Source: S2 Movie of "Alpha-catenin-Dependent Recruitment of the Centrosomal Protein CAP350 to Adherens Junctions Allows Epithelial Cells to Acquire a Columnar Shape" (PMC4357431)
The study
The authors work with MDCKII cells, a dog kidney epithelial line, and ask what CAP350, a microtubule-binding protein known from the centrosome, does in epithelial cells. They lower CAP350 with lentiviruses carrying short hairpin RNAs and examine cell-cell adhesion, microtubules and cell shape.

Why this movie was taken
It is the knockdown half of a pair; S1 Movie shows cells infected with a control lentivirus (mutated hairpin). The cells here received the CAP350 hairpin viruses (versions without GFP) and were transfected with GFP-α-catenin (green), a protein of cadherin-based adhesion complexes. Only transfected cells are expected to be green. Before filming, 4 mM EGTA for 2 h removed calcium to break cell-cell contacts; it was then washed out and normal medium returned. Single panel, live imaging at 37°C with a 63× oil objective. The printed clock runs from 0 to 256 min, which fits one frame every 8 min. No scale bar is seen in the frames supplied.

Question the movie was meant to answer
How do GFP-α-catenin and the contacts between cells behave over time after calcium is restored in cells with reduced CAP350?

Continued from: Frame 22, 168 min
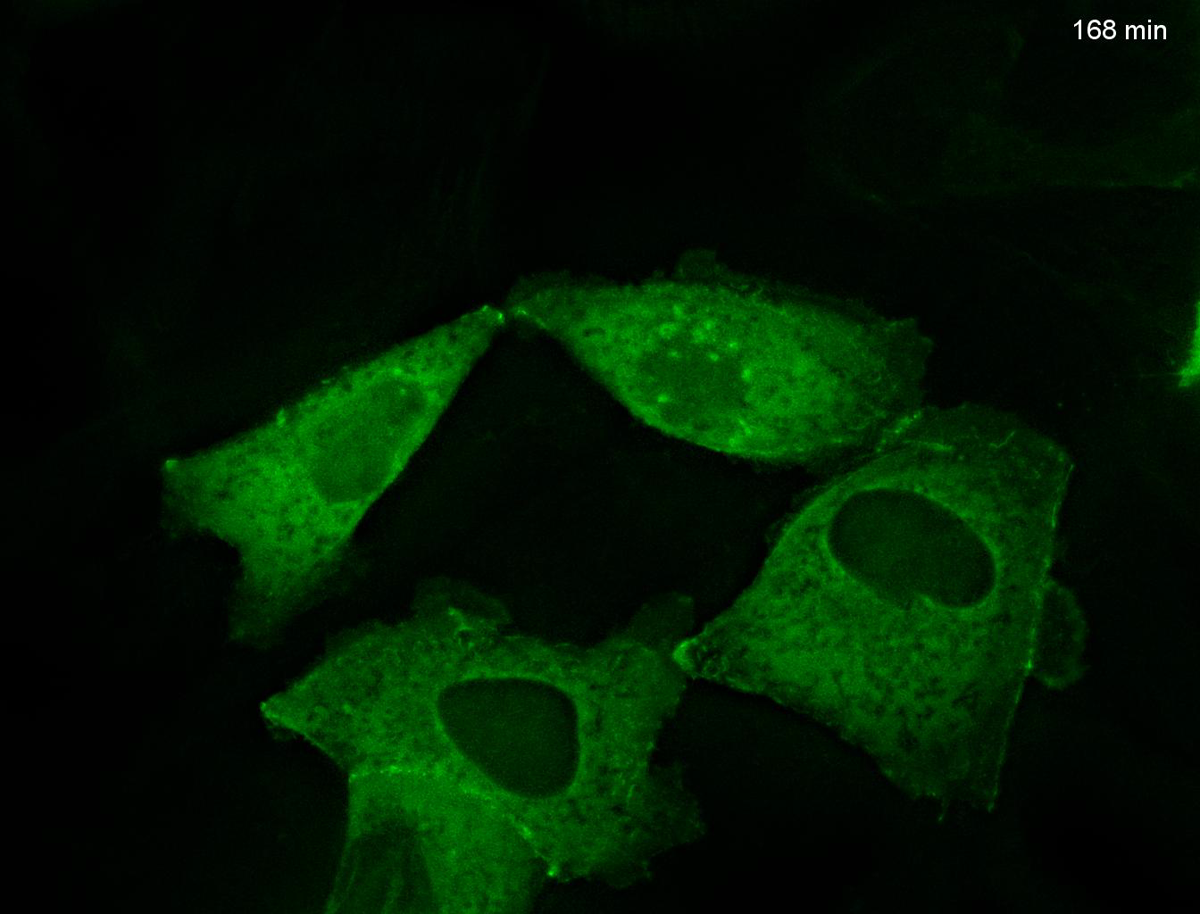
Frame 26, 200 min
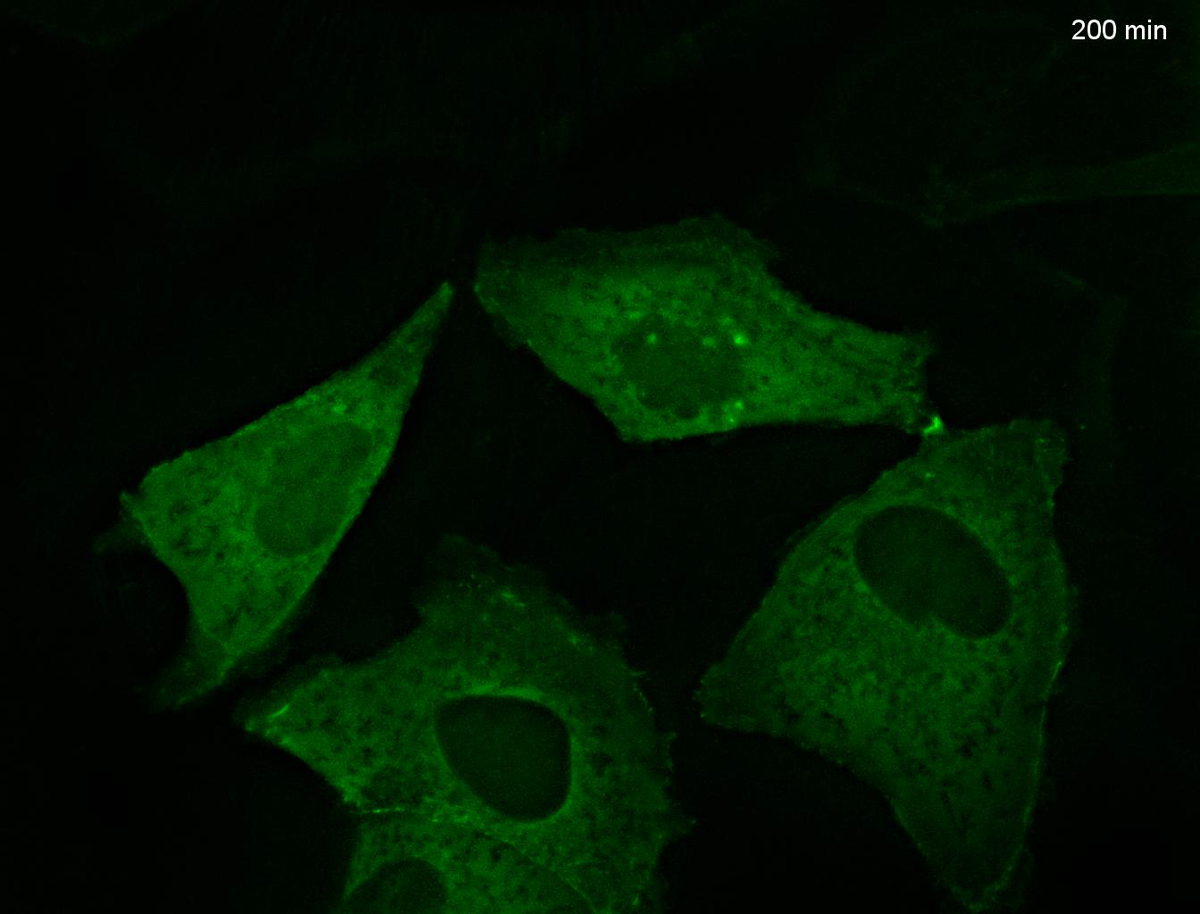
After more than three hours, the cells are losing small contacts faster than they expand them, so a simple delay in assembly looks less likely. The upper pair's facing α-catenin puncta hold through 184 min, but the tips separate by 192 min and the gap widens, with the left cell drawn into a fine point. The central cell's bright tip against the lower-left cell fades and then withdraws, ending a contact that had lasted over two hours. Both losses fit weak adhesions pulled apart by traction.

The exception still does not become a belt. As the right upper cell slides off the central cell, their overlap shrinks to a narrow bridge and its streaks condense into one bright knot, probably clustered cadherin–catenin under load. It rises from about 1.2 to 2.5 times that cell's cytoplasm, despite the general dimming at 200 min. Over its shifting dim neighbour, the lower-left cell keeps a thin, irregular line along the old inner stretch, while by 200 min a short new line appears at the opposite, outer flank, so this contact is relocating rather than only fading. The central cell's beaded far border weakens as its lamella spreads, favouring a ruffling edge over stable adhesion.

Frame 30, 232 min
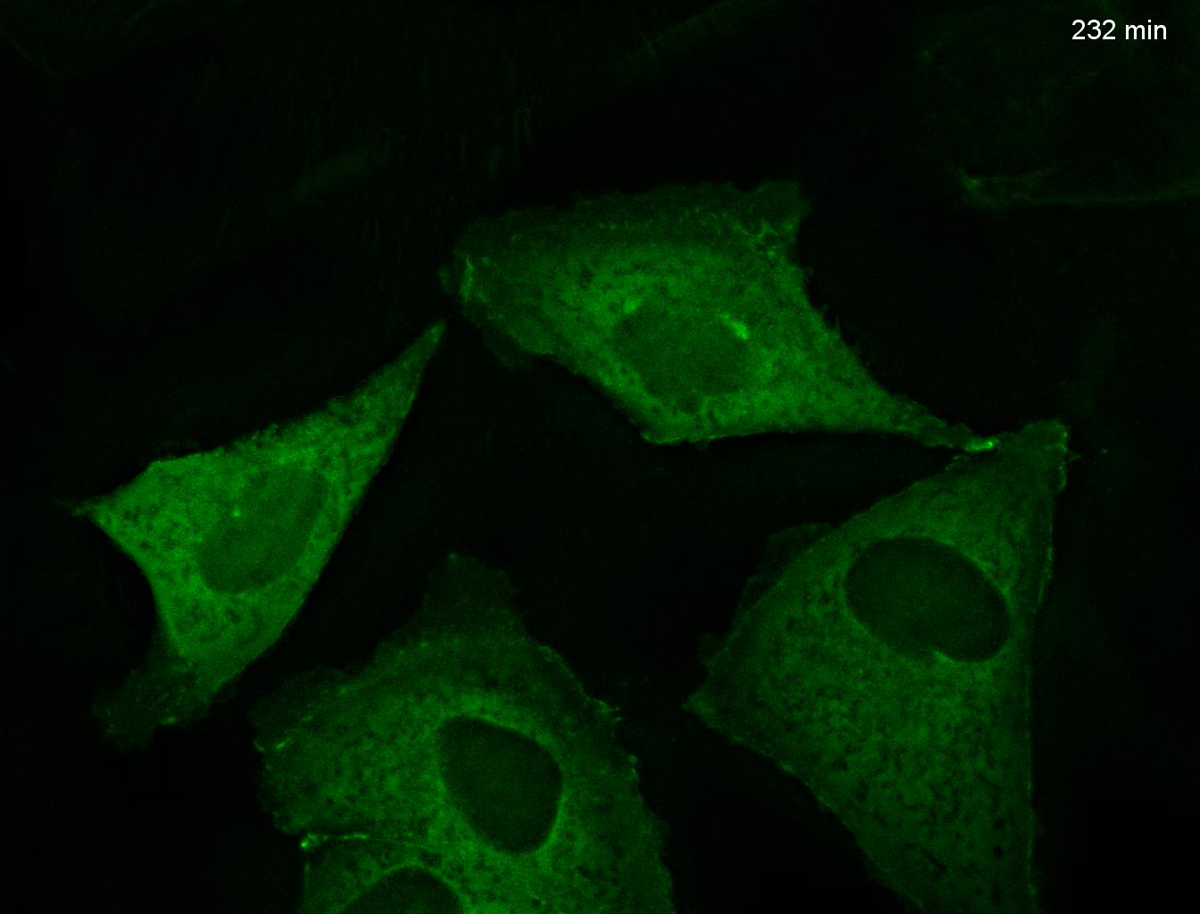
Nearly four hours after calcium return, the cells can keep a loaded adhesion but not broaden it. The right upper cell's knot on the central cell survives, yet as the cells part its blunt end is drawn into a long, tapering arm. α-Catenin there spreads into a short streak by 208 min, breaks into beads by 216 min, and remains as a small bright tip shifted along the central cell's upper edge. Actomyosin tension on clustered cadherin–catenin probably explains this, although the arm is also advancing along its neighbour.

The upper pair comes close again at 208–224 min, tip to lamella, with an α-catenin spot on each side but no shared line, and then draws apart. By 232 min the right cell has a blunt lamella with a short α-catenin line set back from its edge and no labelled partner against it, so not every line marks a junction. The lower-left cell trades its pointed corner for a broad, ruffling front that nears the left upper cell but builds no line there. Its new line at the outer flank of the dim neighbour lasts the whole interval and strengthens, ending at 224–232 min in a bead about four times as bright as the cytoplasm beside it. A contact can therefore still grow stronger, but only over a short stretch.

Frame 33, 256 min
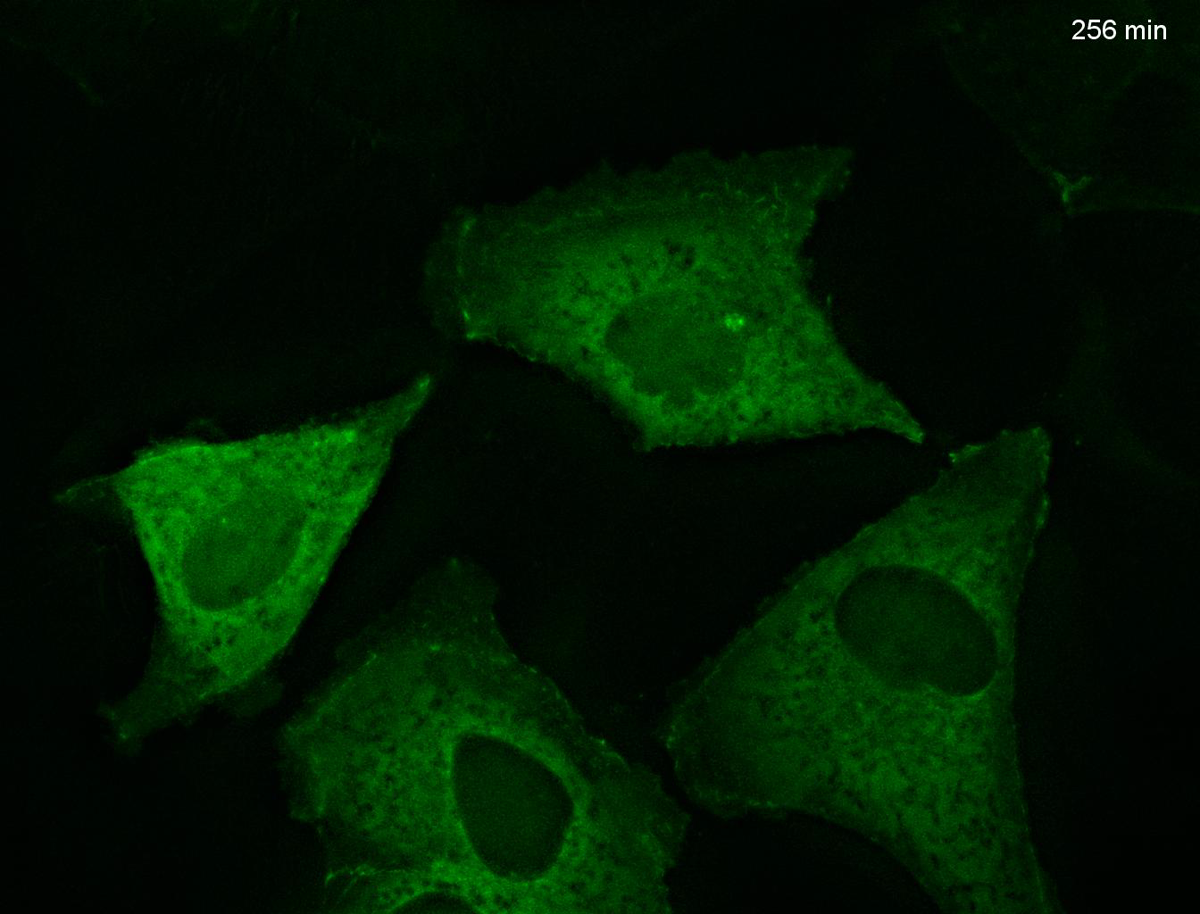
The last strong contact between the bright cells fails, so they end the movie with no continuous α-catenin belt between them. The right upper cell's arm still holds the central cell through a streak at 240 min, thins to a faint thread by 248 min and is free and shorter at 256 min. A few puncta remain on the central cell's side, as expected if traction exceeded a small cadherin–catenin cluster.

The left upper cell also draws its tip back from its partner, whose blunt front keeps a short α-catenin line behind its edge. The lower-left and central cells spread toward each other again and almost meet, without a shared line. Over the dim neighbour the contact does not fail: its bright outer bead dims by 256 min, but a short line remains, still about 1.7 times as bright as the cytoplasm beside it. A very dim cell beyond the right upper cell has a corner that grows much brighter by 240 min and stays bright, several times its own cytoplasm, with thin lines running from it; this is possibly a junction with other weakly labelled or unlabelled cells.

The bright cells thus keep clustering α-catenin and moving but do not expand or retain contacts, while short contacts involving dim cells persist. CAP350 may support expansion through microtubules, which are not visible here; attributing the defect to its loss requires the control movie.

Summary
Restored calcium lets E-cadherin on neighbouring cells bind, while α-catenin couples the complexes to actin. Belt formation requires small clusters to spread and withstand actomyosin pulling. At 0 min, GFP-α-catenin was mostly cytosolic in angular cells, with only a weak beaded rim where the lower-left cell overlay a dim neighbour. By 40–64 min the two lower cells had touched and gathered puncta and short lines, which faded by 88 min although a bridge remained. From 112 to 152 min the overlap with the dim neighbour carried the longest line, nearly continuous; it thinned into beads by 168 min, but a shorter line appeared on the opposite flank by 200 min and lasted to the end. The upper pair met through small spots, parted by 144 min and again by 192 min, then came close at 208–224 min without a shared line. The lower cells' bridge was lost by 200 min, while the right upper cell's contact with the central cell condensed into a bright knot, stretched and released by 256 min. Cells spread and protruded throughout, so traction probably outpulled junctions that never expanded.

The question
After calcium return, these cells recruit GFP-α-catenin to contacts, but mostly as puncta and short lines that do not merge into stable belts. The frames at 64 min (patchy cluster), 120 min (long line, single-point upper contact), 200 min (one loaded knot, other contacts lost) and 256 min (bright cells separated, a short line still over the dim neighbour) show this. In the control S1 movie, lines form between cells by about 30 min, become nearly continuous by about 60 min, and several are still present at 256 min, so the difference is clear. It is still only two fields: the S1 cells started as a closer cluster, knockdown is not visible in individual cells, and microtubules are unseen. Faint outlines suggest that untransfected cells occupy much of the space between the bright ones, so their contacts cannot be judged. α-Catenin overexpression could also contribute. In S4, other knockdown cells filmed for 12 h show α-catenin lines at some borders, so failure over four hours need not be permanent or universal.

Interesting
1. The right upper cell's α-catenin rose from about 1.2 to 2.5 times its cytoplasm as the contact narrowed to a knot (168 to 200 min). Tension may reinforce clusters even when expansion fails, since α-catenin recruits vinculin under tension [PMC4843013], and vinculin accumulates at junctions along MDCK wound edges [PMC3215179]. Moderately sure of the condensation, unsure of the cause. Test: image vinculin and a cadherin tension sensor, with and without blebbistatin.

2. Bright spots beside that cell's nucleus stand out from about 168 to 200 min, then dwindle to one or two, with one clear spot left at 256 min. They could be endosomes carrying internalised cadherin–catenin, pericentrosomal material or overexpression aggregates. Control cells in S1 also have perinuclear spots, so they need not reflect CAP350 loss. Low certainty. Test: co-image E-cadherin, Rab11 and a centrosome marker, and follow surface-labelled cadherin.

3. The longest and most lasting lines involved dim cells: the lower-left overlap (112–152 and 200–256 min) and the very dim cell's corner, which brightened at 240 min. Excess cytosolic α-catenin may hide or disturb junctions, or dim cells may simply give better contrast. Low certainty, few cells. Test: tag endogenous α-catenin, or measure contact enrichment against expression level in control and knockdown cells.

